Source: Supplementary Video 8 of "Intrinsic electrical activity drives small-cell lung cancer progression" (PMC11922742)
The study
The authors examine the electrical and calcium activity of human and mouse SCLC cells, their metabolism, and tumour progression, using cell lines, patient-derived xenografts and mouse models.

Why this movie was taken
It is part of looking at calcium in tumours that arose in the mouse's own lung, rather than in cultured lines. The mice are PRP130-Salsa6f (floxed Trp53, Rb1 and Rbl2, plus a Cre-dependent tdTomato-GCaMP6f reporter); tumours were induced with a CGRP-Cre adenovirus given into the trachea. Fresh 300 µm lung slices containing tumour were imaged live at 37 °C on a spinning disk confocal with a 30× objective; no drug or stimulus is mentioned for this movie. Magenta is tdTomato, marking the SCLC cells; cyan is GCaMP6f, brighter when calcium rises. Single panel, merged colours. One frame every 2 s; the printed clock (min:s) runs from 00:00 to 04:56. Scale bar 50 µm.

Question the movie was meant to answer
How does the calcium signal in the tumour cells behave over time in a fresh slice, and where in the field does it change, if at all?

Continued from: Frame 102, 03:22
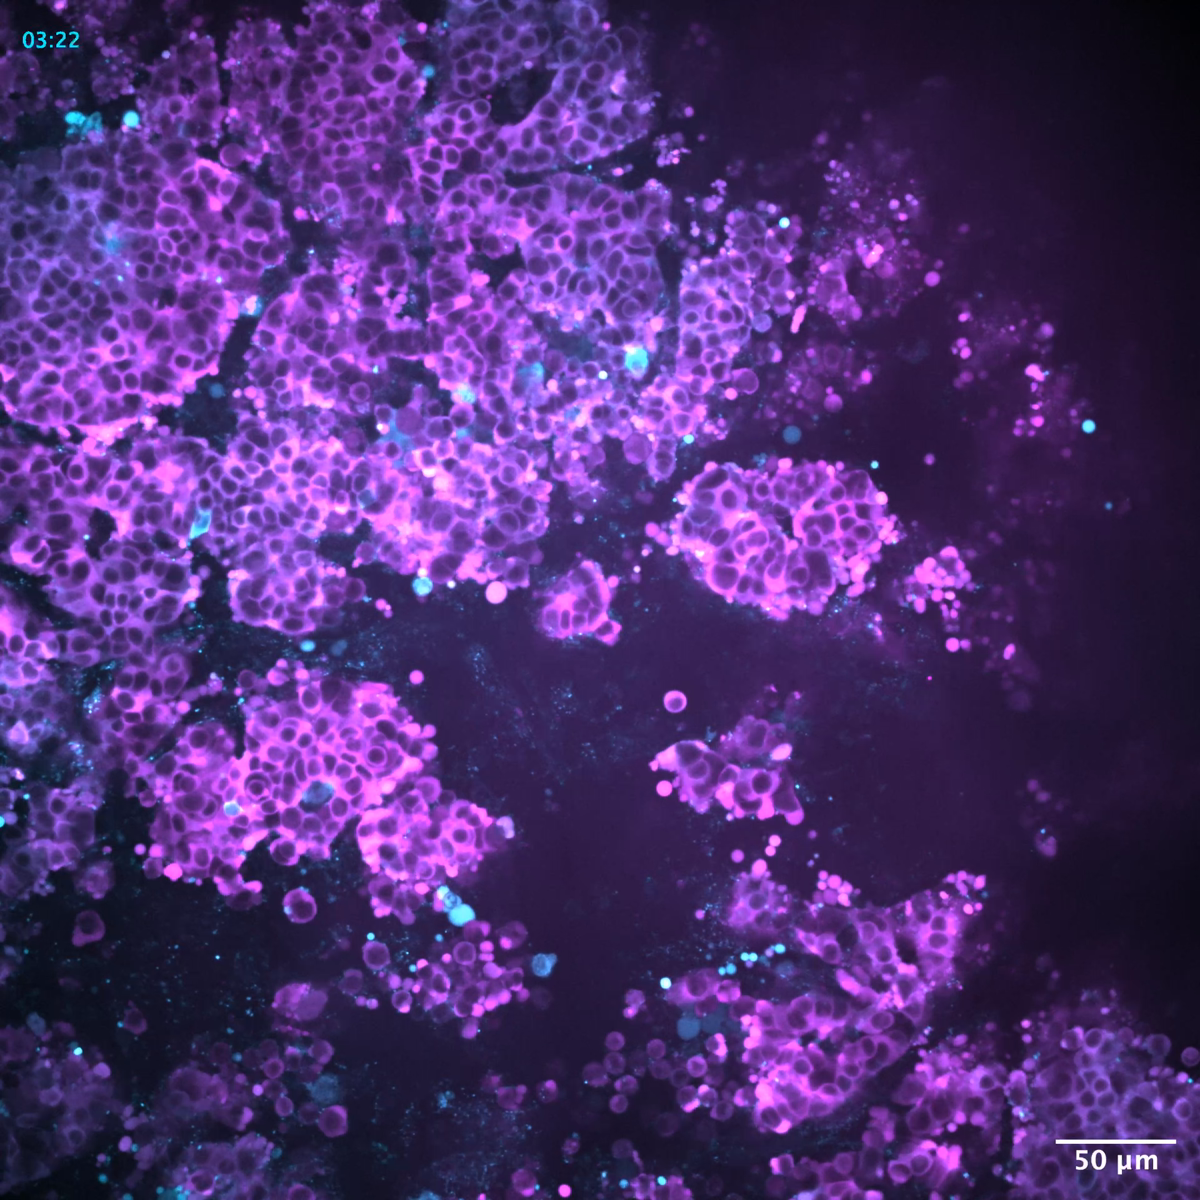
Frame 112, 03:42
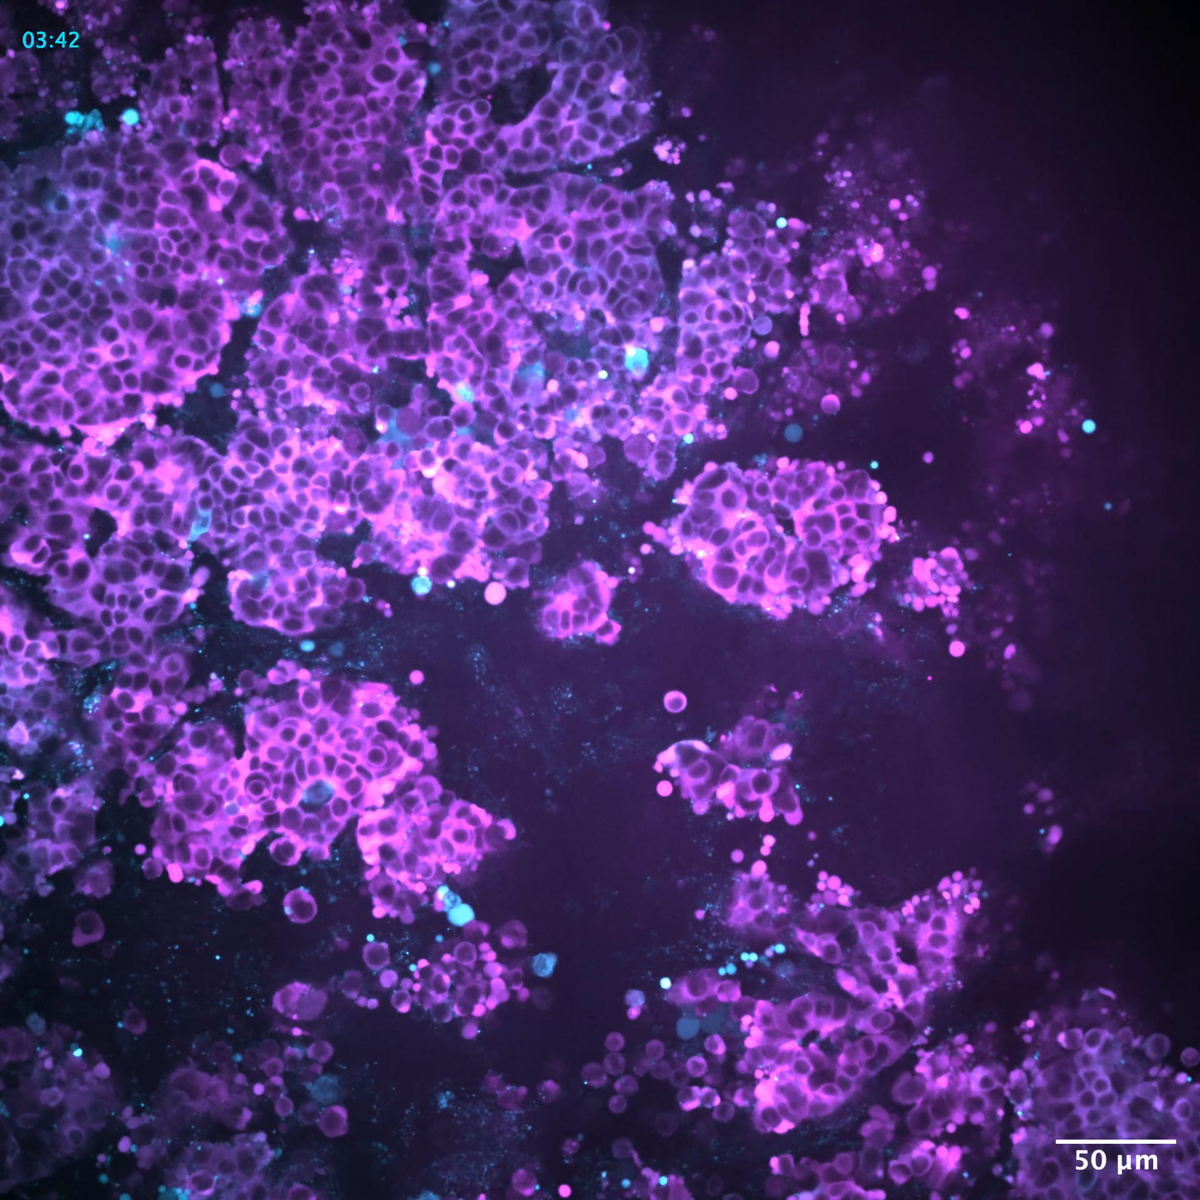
The tumour cells that held calcium high are now clearing it, and only small or short events replace them. In the main mass, the cell beside the gap keeps a plateau of GCaMP6f until about 03:38 but is clearly weaker by 03:42, after roughly half a minute. Calcium entry or store release has probably slackened enough for pumps and exchangers to catch up. A neighbouring cell brightens faintly at 03:38, too weakly to call a spread. The long-firing cell in the lower-left nest has lost most of its signal and keeps only a small tail by 03:42, so its prolonged elevation was reversible. The cell at the tip of the adjoining lobe has also lost its signal, a shorter event. The long-bright cell in the same nest stays unchanged, so it remains a different case.

In the detached nest, GCaMP6f rises slightly along the cytoplasm of the end cell by 03:42, which may be a weak second event. In the crescent's nest, the cell that fired at 01:14 and 02:22 lights again at 03:42. A loose cell beside the lower-right nest gains GCaMP6f from 03:38, starting at one side, too late to tell a transient from damage-related calcium entry. In the rosette, the cleft site rises weakly around 03:32.

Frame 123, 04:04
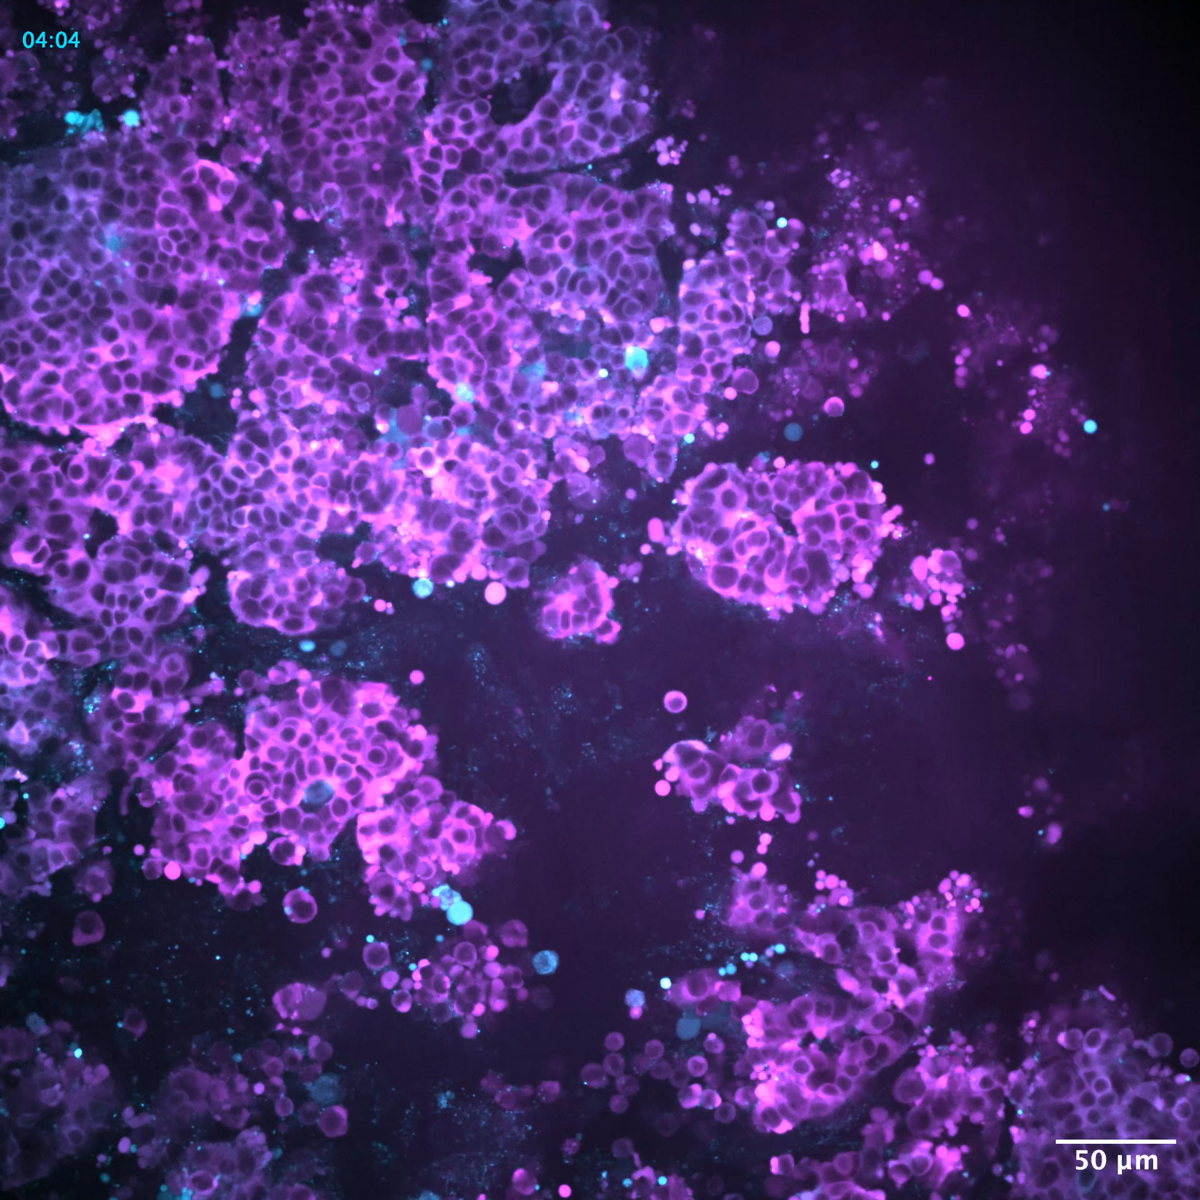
The tumour has gone back to a mostly quiet state, with calcium firing still brief and local. In the main mass, the cell beside the gap between nests finishes clearing its calcium and is near baseline by 04:04, leaving its tdTomato-marked surroundings in place. Even a rise lasting tens of seconds was therefore reversible, probably because pumps overtook a waning influx or store release. A short GCaMP6f rise appears at the upper border of the lower-left nest around 03:56 and is gone by 04:04, with no visible spread to neighbours.

The loose cell beside the lower-right nest keeps its signal for over 20 seconds. That leans toward damage-related calcium loading, although a long transient remains possible. The cell at the end of the detached nest does not develop a strong second event.

The rosette stays tdTomato-dominated, and the long-bright cells hold steady. Bodies at the rosette's outer edge shift without a calcium rise, so they are probably loose or blebbing cells.

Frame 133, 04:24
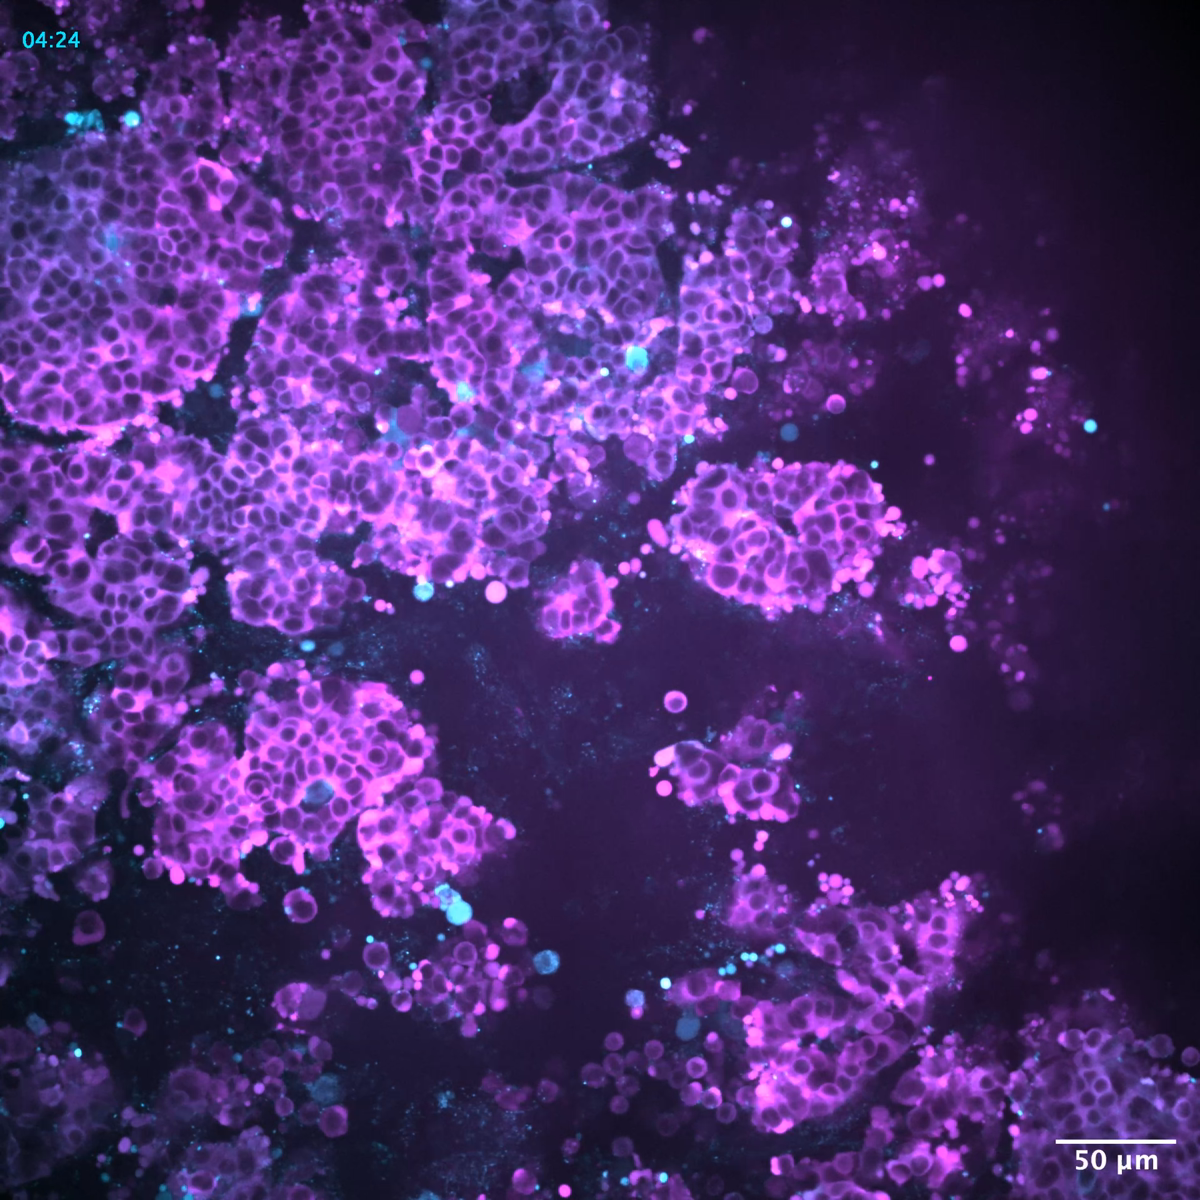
The end cell of the detached nest is firing strongly again, about three minutes after its burst at 01:14 and after only a weak rise near 03:44. GCaMP6f relative to tdTomato starts up at 04:06, peaks at 04:10-04:12 and is still slightly raised at 04:24. The cytoplasm capping the nucleus and the bulge at the outer end rise in the same two-second steps and fall at a similar rate.

Calcium therefore reaches the cap and the bulge together, as far as this sampling shows, so the bleb-like bulge is still continuous with the rest of the cytoplasm and shows no obvious deficit in clearance. It looks brighter for longer mainly because it carries dense tdTomato, meaning more reporter in thick cytoplasm. Blebbing raises the possibility that this cell is stressed, although its repeated recovery argues against irreversible overload. Its nestmates show no matching rise.

Elsewhere, several separate sites brighten at 04:04-04:10: the granule-rich region beside the lower-left nest, a cell near the gap in the main mass, two in the central main mass and, weakly, the round cell. They are too far apart for contact, so this is chance or a diffuse drive. The rosette stays quiet, and the long-bright cells hold steady. The loose cell beside the lower-right nest keeps its signal past 40 seconds, further favouring damage-related loading.

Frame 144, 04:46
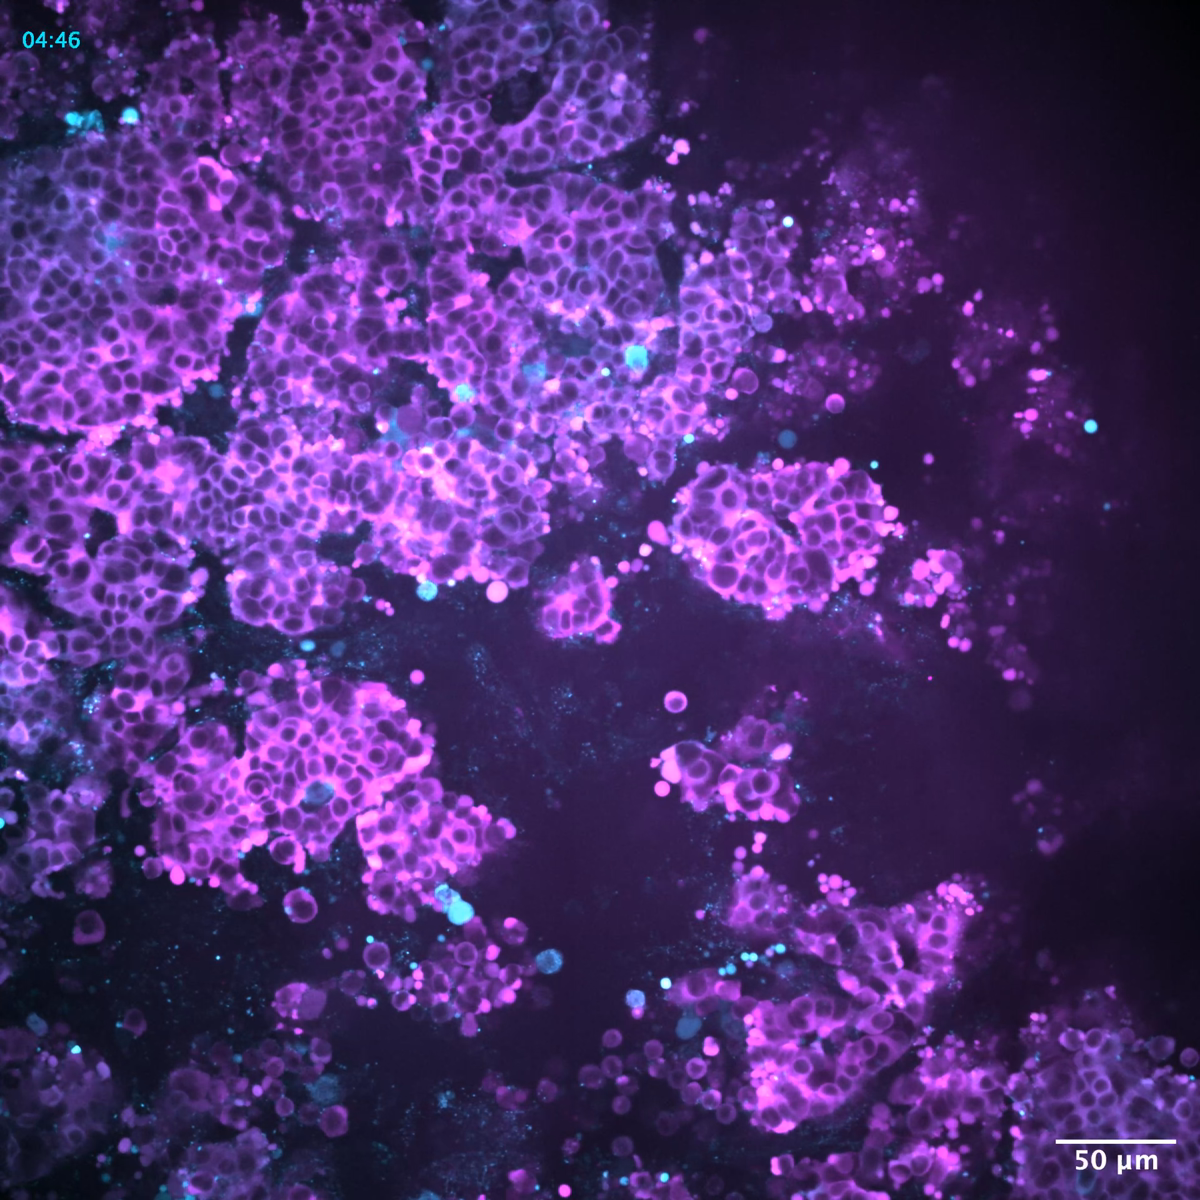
The rosette fires again during this interval: at 04:26 the far-side cell that lit at 00:22 and 01:08 brightens around its nucleus, and cytoplasm near the nest's upper side brightens in the same frame. Both are fading by 04:28-04:30. Two cells of one nest turning on together hints at coupling or a shared input, although a single coincidence proves neither. In the main mass, the cell that flared at 00:56 and 02:32 brightens modestly at 04:24-04:26, and another shows a brief ring at 04:36. In the lower-right nest, the cell that fired at about 00:16 rises again at 04:44. Firing is still sparse, but the same cells keep returning.

The end cell of the detached nest reshapes its surface without firing. Its GCaMP6f relative to tdTomato is back near baseline by about 04:30, and from about 04:36 to 04:46 the tdTomato-rich outer bulge broadens and extends along the cell's side. Bleb growth of this kind usually means that the membrane has locally detached from the actin cortex and cytoplasm is flowing in. Because the bulge grows here, and near 02:20, at low calcium, the link to firing is unproven.

The long-bright cells hold their signal. Loose bodies above the rosette shift and brighten in tdTomato, probably through drift or focus.

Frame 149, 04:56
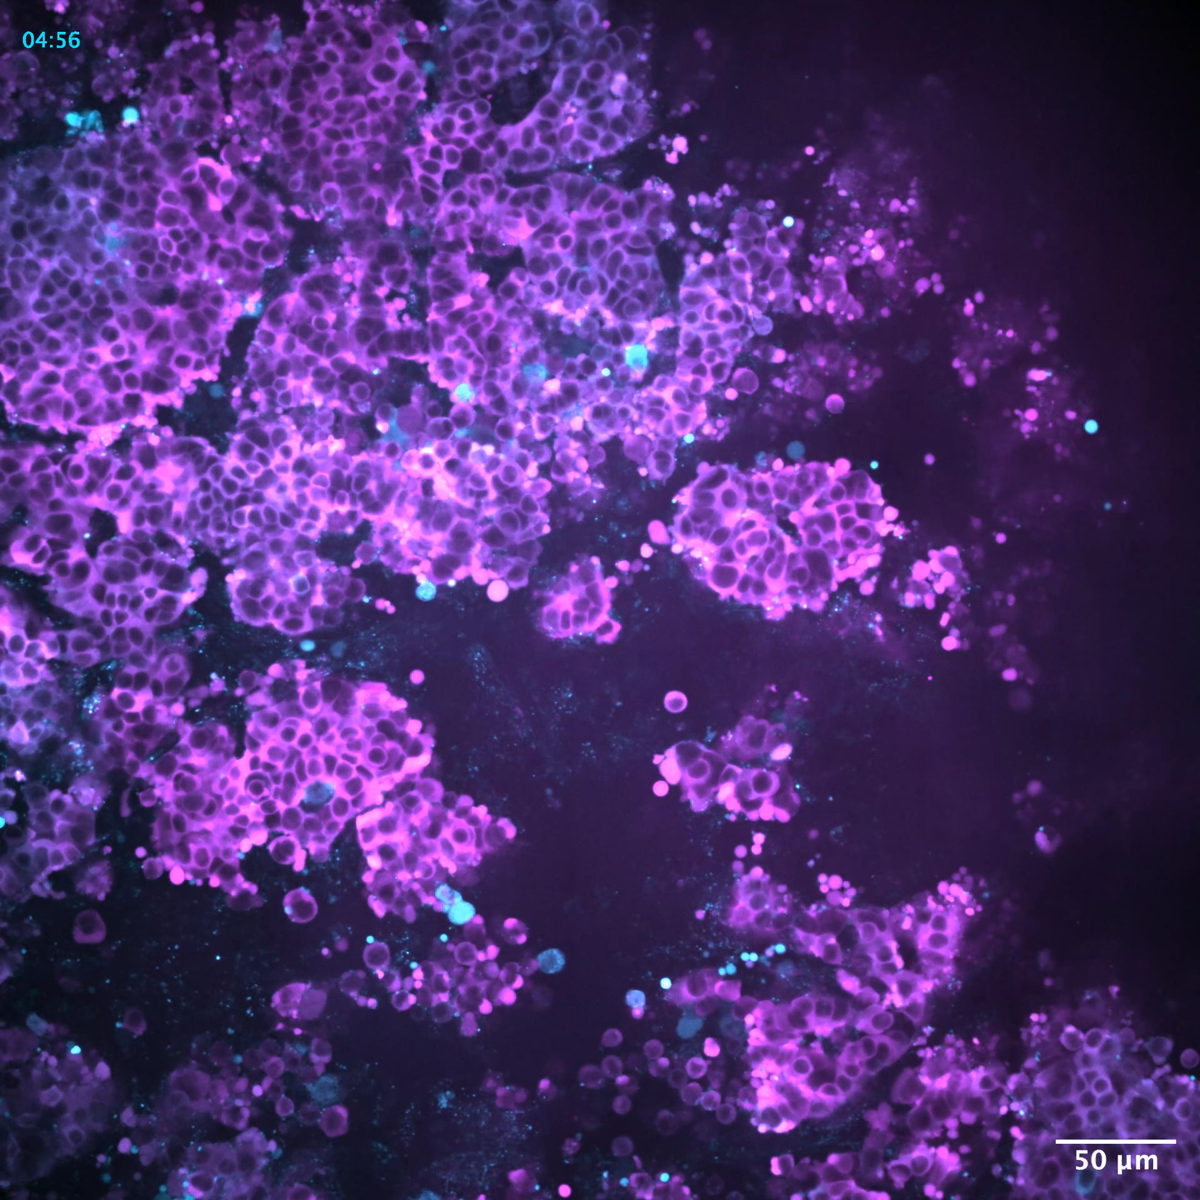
The tumour ends the movie as it behaved throughout, with calcium rises in scattered cells and no coordinated wave. In the crescent's nest, the round cell fires once more: GCaMP6f appears around its nucleus at 04:52, peaks at 04:54 and is already weaker at 04:56. In the central main mass, another cell brightens from 04:48, peaks at 04:50 and remains raised at the end, as it had fired at 02:48 and 04:08. One cell of the detached nest, which also fired at 00:26 and 02:36, brightens at about 04:52. The nestmates around these cells stay tdTomato-dominated.

In the detached nest, the end cell keeps its tdTomato-rich bulge without a new burst, and the rosette stays quiet. The tdTomato-poor body above the rosette drifts toward it at steady brightness, again fitting a loose cell or debris.

Over nearly five minutes, repeated, reversible transients in the same scattered cells support spontaneous, mostly cell-autonomous excitability. Occasional lagged brightening of touching cells suggests weak, short-range coupling. Without a channel blocker or voltage recording, voltage-gated entry remains likely but unproven; slicing stress could also contribute.

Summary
The tumour cells behave like sparse, spontaneously excitable neuroendocrine cells: most hold cytosolic calcium low, while a few raise it repeatedly and recover. Calcium probably enters through voltage-gated channels, perhaps with store release, and pumps and exchangers clear it. Salsa6f, a cytosolic fusion excluded from the nucleus (PMC5747524), shows this as GCaMP6f brightening in cytoplasm that keeps its tdTomato.

Firing recurs in the same cells. A round cell at the lower edge of the main mass fires at 00:14, 00:32, 01:38, 03:00 and 04:54, with a weak rise at 04:08. In the rosette, an edge cell has one two-pulse burst (00:18-00:44), a far-side cell fires at 00:22, 01:08 and 04:26, and a cleft site at 00:58 and 02:16. The end cell of the detached nest fires at 01:14 and 04:10, and a nestmate at 00:26, 02:36 and 04:52. Other events are long: the crescent-shaped cell from 00:14, a lower-left nest cell from 02:18 with a plateau from 02:34 to about 03:18, and a main-mass cell from 03:08 to about 03:45. Nest architecture persisted, and no tissue-wide wave appeared.

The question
Calcium rises spontaneously, irregularly and reversibly in scattered cells, in the main mass, the rosette, the detached nest, the lower-left and lower-right nests, while most of the tumour stays tdTomato-dominated. The clearest evidence is the round cell's repeats (01:36, 01:38, 01:44) and the lower-left cell at 02:42 against 02:14 and 04:04. Most events stay in one cell. At least three look locally contagious: tissue touching the crescent-shaped cell lights two to eight seconds after it (00:14-00:22), one main-mass cell is followed by the curved cytoplasm beside it (02:36-02:42), and cells abutting the lower-left firing cell brighten faintly (02:42). Nothing resembles the collective flash of many cells in this study's cultured spheroid movie.

The movie answers the descriptive question clearly for strong events, but only partly for weak or fast ones, given 2 s sampling, one focal plane and merged channels. GCaMP6f also dims across the whole field in the first half minute while tdTomato holds, probably from bleaching. The movie does not show the calcium source, action potentials, or whether slicing provokes activity.

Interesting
1. Firing has two forms: sharp transients that rise in one or two frames and decay in a few seconds, repeated by the same cells, and plateaus of about 30 s or more that end abruptly or slowly. I am confident in the difference, not its cause. Patch recording with faster imaging, plus tetrodotoxin, calcium-channel blockers or store depletion, would separate bursts of action potentials from store release or weak clearance.

2. Touching cells sometimes light with a lag of seconds, and distant cells sometimes turn on together (00:14, 04:04-04:10). Confidence is moderate for local spread and low for long-range coordination, which is only marginally more than chance would give. Gap-junction and receptor blockers, with longer recordings, would test both.

3. Some bright bodies barely change over five minutes, and one in the lower-left nest fills its centre and is tdTomato-poor. Because Salsa6f is a fusion, high calcium alone would not explain missing tdTomato; autofluorescent or dying cells are more likely. By contrast, an upper-margin cell (from 01:10, over a minute) and a loose cell (from 03:38 to the end) were seen switching on and staying high, fitting calcium overload. In the detached nest, the end cell's bulge grows at low calcium, so blebbing and firing are not clearly linked. I am moderately confident. Reporter-negative slices, viability dye and macrophage staining would distinguish these.

